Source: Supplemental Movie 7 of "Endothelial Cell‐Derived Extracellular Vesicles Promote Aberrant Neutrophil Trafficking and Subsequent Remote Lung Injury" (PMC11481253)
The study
The authors use a mouse sepsis model, cultured cells and patient samples to ask whether extracellular vesicles (EVs) released by endothelial cells affect how neutrophils behave in the lung.

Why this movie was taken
It is the treated half of a pair. A normal, anaesthetised C57BL/6J mouse was injected intravenously with EVs collected from cultured mouse lung endothelial cells stimulated with LPS for 24 h; the paired movie uses EVs from unstimulated cells. Confocal intravital imaging of the lung microcirculation, one panel. Green: FITC-dextran in the blood, marking vessels. Red: PE-conjugated anti-Ly6G antibody, marking neutrophils. Blue: DiD, the dye on the injected EVs. Methods state images every 30 s; no clock is printed and the time after injection is not stated for this movie. 8 frames. Scale bar 25 µm.

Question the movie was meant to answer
Where are the injected EVs and the neutrophils in relation to the vessels and to each other, and does this change over time?

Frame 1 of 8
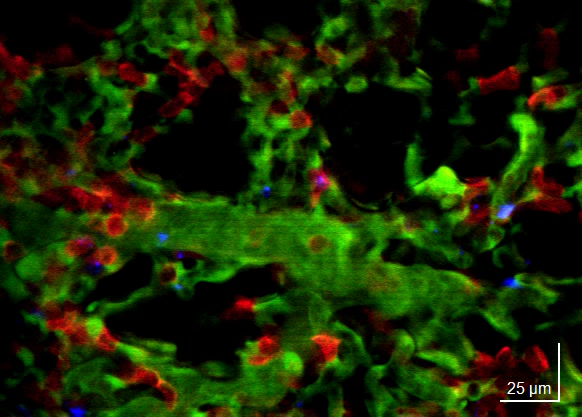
The lung's microcirculation brings blood within a thin wall of air: FITC-dextran plasma fills a meshwork of capillaries around unlabelled spaces, most of them probably alveoli, and a wider vessel about 25–30 µm across that joins this network. Lung capillaries are known to be narrower than many neutrophils, so these cells must deform to pass, and even a healthy lung holds a slow-moving, marginated pool. The experiment asks where EVs from LPS-stimulated endothelium settle in an otherwise normal mouse, and whether neutrophils meet them.

Ly6G-positive neutrophils are already numerous. Those in or over the wider vessel are mostly round, with surface label ringing a darker interior, while many in the capillary bed are elongated or angular, as expected of cells squeezed into narrow segments. They cluster beside one end of the wider vessel. Without a pre-injection view, this abundance cannot be credited to the EVs.

DiD signal sits in scattered spots, some several micrometres across and so probably EV clusters, EVs gathered in cells, or dye aggregates. Several lie along capillaries or over the wider vessel without a neutrophil; a few overlap Ly6G, most clearly in a cell just beside the wider vessel. One optical plane cannot separate uptake from attachment or chance overlap.

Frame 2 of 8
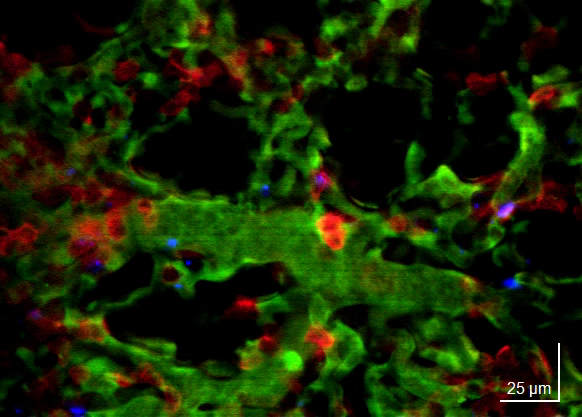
Neutrophils exchange quickly in the wider vessel while most DiD-marked EV material stays put. Within one interval (nominally 30 s), two touching, brightly Ly6G-positive neutrophils have appeared at the vessel's upper edge, where a capillary joins it. They probably arrived with the blood and slowed or lodged at the junction, though entry from another focal plane is possible. They carry no visible DiD, so nothing here ties their stopping to bound EVs. The cluster at one end of the vessel has also rearranged, with some round cells gone and others new, so part of this pool is mobile.

The DiD-positive neutrophil just outside the vessel has kept its place and its signal. Most other DiD spots also remain, too long for particles drifting in flowing plasma, so they are probably held by cells or vessel walls. Two spots at the vessel's lower edge are the exception: they travel about 5 µm in parallel and keep their 11 µm spacing, while the deposit on the nearby capillary loop stays put and a thin Ly6G-positive profile beside them moves under 2 µm. Bulk tissue movement does not explain that. One Ly6G-negative cell may carry both, or a sheet of tissue at another depth may have slid.

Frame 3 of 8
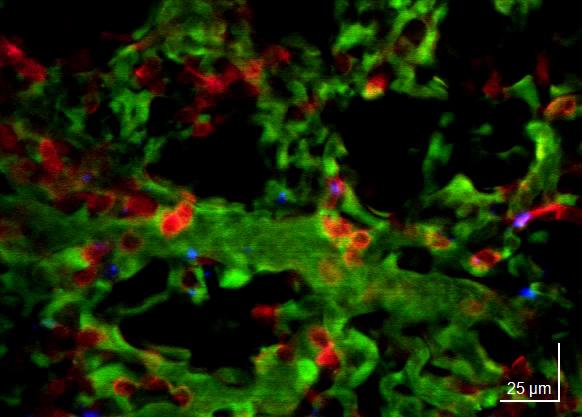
Neutrophils keep lodging and rearranging along the vessel walls while most DiD-marked EV deposits hold their places in the tissue. The whole field moves by about 7 µm, probably with breathing or heartbeat, and the large DiD spots ride along with it, which supports their being held by cells or walls. The two spots at the vessel's lower edge gain about another 2 µm on the loop deposit, again in parallel and at the same spacing, so a shared carrier remains possible. At the capillary junction the bright pair has become about three profiles, one stretched along the wall, so cells are still held there. Two bright neutrophils, without obvious DiD, now sit at the upper wall near the crowded end, where only one dimmer cell was evident.

The most relevant change is in a capillary to the right of the wider vessel: a neutrophil now overlaps the site of a small DiD spot that earlier had no neutrophil. It may have met EV material already held there, but altered alveolar-wall profiles indicate some focal shift, so it could have been just out of plane. The DiD-positive neutrophil beside the vessel persists.

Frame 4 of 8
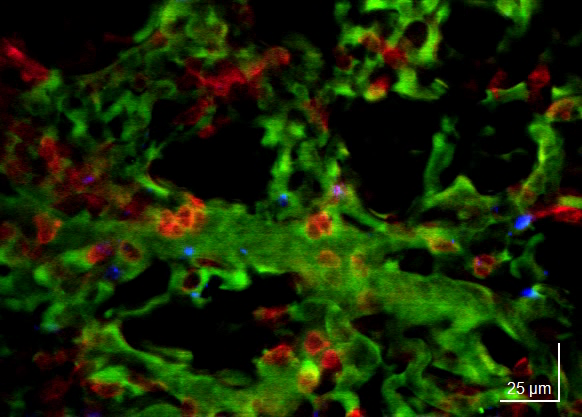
The bright neutrophils at the capillary junction start to shift along the vessel wall rather than stay lodged. Their group, now a compact pair, lies about 10 µm further along the upper wall and just past the junction mouth, as crawling or a short roll would leave it; replacement between frames is possible. Dimmer round neutrophils lie further into the vessel and may be released cells or cells in another focal plane. At the upper wall near the crowded end, the group persists and shows about three touching profiles. Neither group carries obvious DiD, so EV contact is not visibly required for stopping.

In the capillary to the right, the neutrophil overlapping a small DiD spot is still there with its signal, so this association outlasts one interval, as attachment or uptake would. Beside the wider vessel, the supposed DiD-positive neutrophil has lost about two thirds of its Ly6G-positive area while DiD is unchanged; the neutrophil may be moving off EV material held by the wall, or slipping out of focus. Ly6G overlap has also shrunk at the large deposit beside the long neutrophil at the far right. Most deposits keep their places, but one of the two drifting spots at the vessel's lower edge has moved back about 3 µm and the other has dimmed, so their parallel travel has ended.

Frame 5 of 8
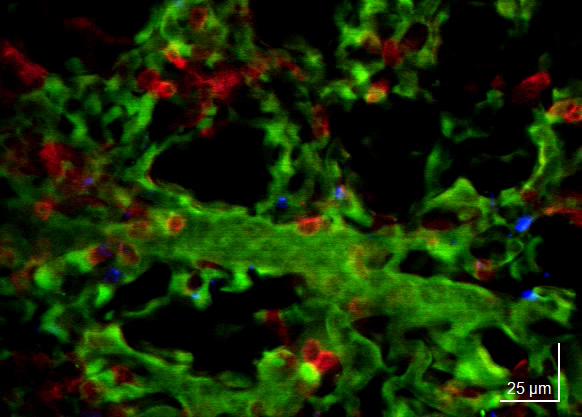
Neutrophils leave the wider vessel's wall within one interval. At the upper wall near the crowded end, the three touching cells give way to one round cell with a dimmer one nearby. The pair that started at the capillary junction becomes a single flattened cell, about 4 µm further along the upper wall. Brightly Ly6G-positive area falls by more than a third while dextran does not dim, which fits loss of neutrophils from the plane, by departure or by focal shift. Brief holding at the crowded end fits margination or weak adhesion, and the stepwise advance past the junction suggests crawling.

Most DiD deposits remain, but the minority of spots at the lower edge of the vessel is mobile. The larger drifting spot has gone, and a small spot over the vessel has probably moved about 7 µm to the lower edge. The other drifting spot is still beside the capillary loop, in a gap without dextran or Ly6G.

EV and neutrophil signals also separate. Beside the vessel, DiD persists with only a sliver of Ly6G, which favours EV material held by the wall or another cell over a stably loaded neutrophil. In the right-hand capillary, the DiD-associated neutrophil remains but shows a smaller profile. Near the crowded end, a DiD-overlapping neutrophil persists.

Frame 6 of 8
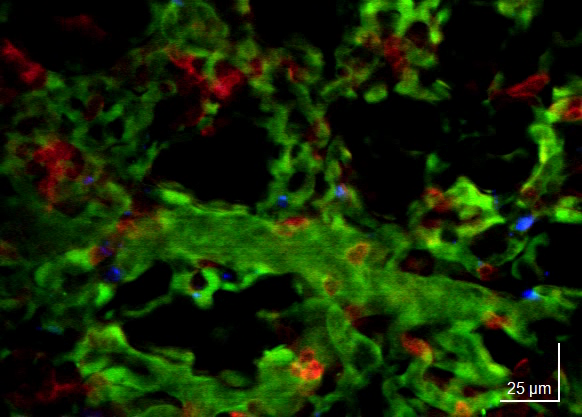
Neutrophils keep turning over around EV material that mostly stays behind. At the far right, the long neutrophil beside the large DiD deposit is gone and dextran fills much of its place, as if plasma had re-entered a capillary the cell was plugging; the deposit has not moved. In the right-hand capillary, the DiD spot now sits at the edge of a rounded neutrophil instead of within its profile. That weakens my suggestion of attachment or uptake there and favours EV material held by the wall or another cell. Near the crowded end, one neutrophil still overlaps DiD while its neighbour has gone. One small DiD spot does travel: beside the capillary loop it advances about 5 µm through a gap without dextran or Ly6G, as an unlabelled cell could carry it.

In the wider vessel, the lone round cell at the upper wall has disappeared. The flattened cell has moved another 6 µm or so the same way along the wall, which fits crawling better than replacement, and is now about 17 µm past the junction. A round neutrophil, probably the dim one seen before, is clearer over the vessel, and another without clear DiD appears in a capillary below it. Altered alveolar-wall profiles mean some of these changes may be focal shift, but the fixed large deposits argue against simple sideways tissue movement.

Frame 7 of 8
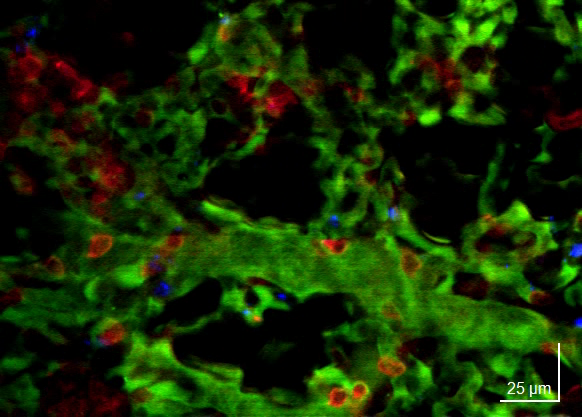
Neutrophils keep arriving and moving on while most EV deposits remain anchored. The lung field jumps about 23 µm, probably from breathing or a stage shift, and the large DiD deposits still in view travel with the vessels and alveolar spaces.

The most relevant change is left of the lower alveolar space: a round neutrophil now overlaps the edge of a faint DiD spot that had no neutrophil beside it in the previous frame. It probably reached material already held there, as some Ly6G signal did in frame 2, though the stronger DiD and altered capillary profiles could mean a focal shift, and overlap does not show uptake. In the right-hand capillary, DiD stays at the rounded neutrophil's edge, so contact may persist without evident internalisation.

Elsewhere, neutrophils without clear DiD keep moving. The wall cell is brighter and has advanced about another 5 µm, to some 22 µm past the junction; it passes about 11 µm from a fixed DiD deposit outside the wall without overlapping it. Two cells within the wider vessel persist, and the touching group below it has spread apart. Another neutrophil appears near the crowded end. The travelling DiD spot beside the capillary loop gains only 2–3 µm. Deposits newly visible at the upper left lay outside the previous view, so they are not evidence of EV arrival.

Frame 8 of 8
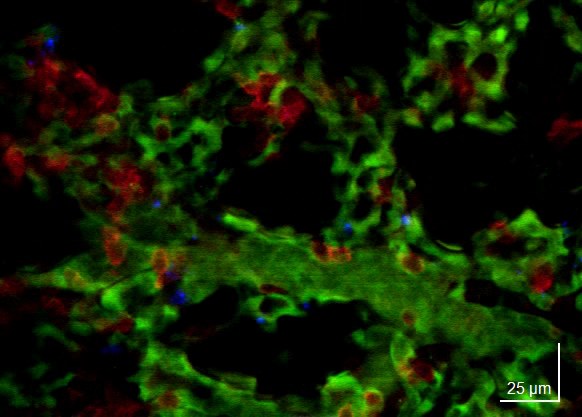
Neutrophils keep moving past EV material that mostly remains in the tissue. The field shifts about 7 µm and the large DiD deposits still in view travel with it, apart from small local deformation.

Contacts change. Left of the lower alveolar space, the DiD spot stays, but the round neutrophil over it is gone; a flattened, dimmer Ly6G profile lies about 10 µm away. In the right-hand capillary, a brighter neutrophil lies about 12 µm from the previous cell's position, on the other side of the DiD spot and still touching it. Either the cell crept past or another replaced it. The spot is back near the brightness it had before any neutrophil overlapped it, which favours material held by the wall or another cell over uptake.

Near the crowded end, an elongated neutrophil with a narrow tail now lies beside the DiD-overlapping profile, probably crawling or squeezing into a branch. On the upper wall, the advancing neutrophil is now one of two touching cells, about 27 µm past the junction and without DiD, while another neutrophil sits near the junction itself. The small DiD spot beside the capillary loop moves about 4 µm further, toward the lower alveolar space. Across these eight frames, EV material is mostly anchored and encounters mostly transient; uptake, and any EV effect on neutrophils, remain unproven.

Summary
The lung microcirculation passes blood through capillaries so narrow that neutrophils must squeeze, slow and queue. In this mouse, neutrophils were abundant from the first frame and exchanged quickly over nominally 3.5 minutes (8 frames, 30 s apart; the paired movie's clock shows 27 s; time since injection unknown). A bright pair appeared where a capillary joins the wider vessel by 0.5 min, regrouped by 1 min, then advanced along the upper wall as a pair and later a single cell, reaching about 27 µm past the junction by 3.5 min, when it again touched a partner. Near the crowded end, a wall group built up by 1–1.5 min and was gone by 2.5 min. So some neutrophils were held briefly and others probably crawled, although focal shifts mimic some arrivals and departures. Most DiD deposits kept their place relative to the tissue, so walls or resident cells probably hold them; a few small spots moved. The deposit beside the vessel lost most of its Ly6G overlap between 1 and 2 min, weakening my first reading of a DiD-loaded neutrophil. Within the tissue common to all frames, brightly Ly6G-positive area fell from about 5.6% to 1.9%, most sharply between 1.5 and 2 min. Departure, focal shift and label fading cannot be separated.

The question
Partly answered. EV material lies mostly along capillaries and beside the wider vessel, and about ten sites can be followed from frame 1 to frame 8. Most lack neutrophils at any moment, and the share of DiD area overlapping Ly6G fell from about a third to a tenth or less, alongside the fall in Ly6G signal. Overlaps usually loosen: beside the vessel (frames 3–5), in the right-hand capillary (overlap in frames 3–5, edge contact in frames 6–8), and left of the lower alveolar space (frames 7–8). Overlap near the crowded end lasts longer. Neutrophils also stop and move without visible DiD, notably along the upper wall. A single plane cannot distinguish uptake, attachment or a luminal from an extravascular position. In the paired movie with EVs from unstimulated cells, five large DiD deposits also stay within about 1 µm for ten frames and neutrophils also turn over, so anchoring is not peculiar to LPS-EVs. That field shows fewer bright neutrophils and fewer DiD spots, but two single fields without pre-injection views or known matching of dose and display cannot show that EVs changed neutrophil behaviour.

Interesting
1. One small DiD spot beside the capillary loop below the wider vessel travels about 19 µm in total (frames 1–8; dim in frame 4) while the loop's own deposit stays fixed. It crosses a gap without dextran or Ly6G, at 5–6 µm/min, and over the first two intervals a second spot kept pace 11 µm away. A crawling Ly6G-negative cell, perhaps a monocyte or macrophage, could carry it. Confidence is moderate, as identity is inferred between frames and a sliding tissue layer is possible. Test: faster z-stacks with monocyte and macrophage reporters, plus a DiD-only control.

2. The neutrophils on the upper wall advance the same way in every interval from frame 3, at roughly 10–12 µm/min from frame 4 on, and pass about 11 µm from a fixed DiD deposit without overlapping it. Crawling at 9.6 µm/min is reported for untreated mouse lung (PMC11615809), so this speed needs no EV effect. Confidence is moderate; replacement is possible. Test: photoconvert single neutrophils and block LFA-1 or Mac-1.

3. Dextran fills much of a far-right capillary once its long neutrophil disappears (frames 5–6), suggesting temporary plugging. Confidence is low to moderate because of focal shift. Test: track labelled red cells in volumetric imaging, with and without neutrophil depletion.

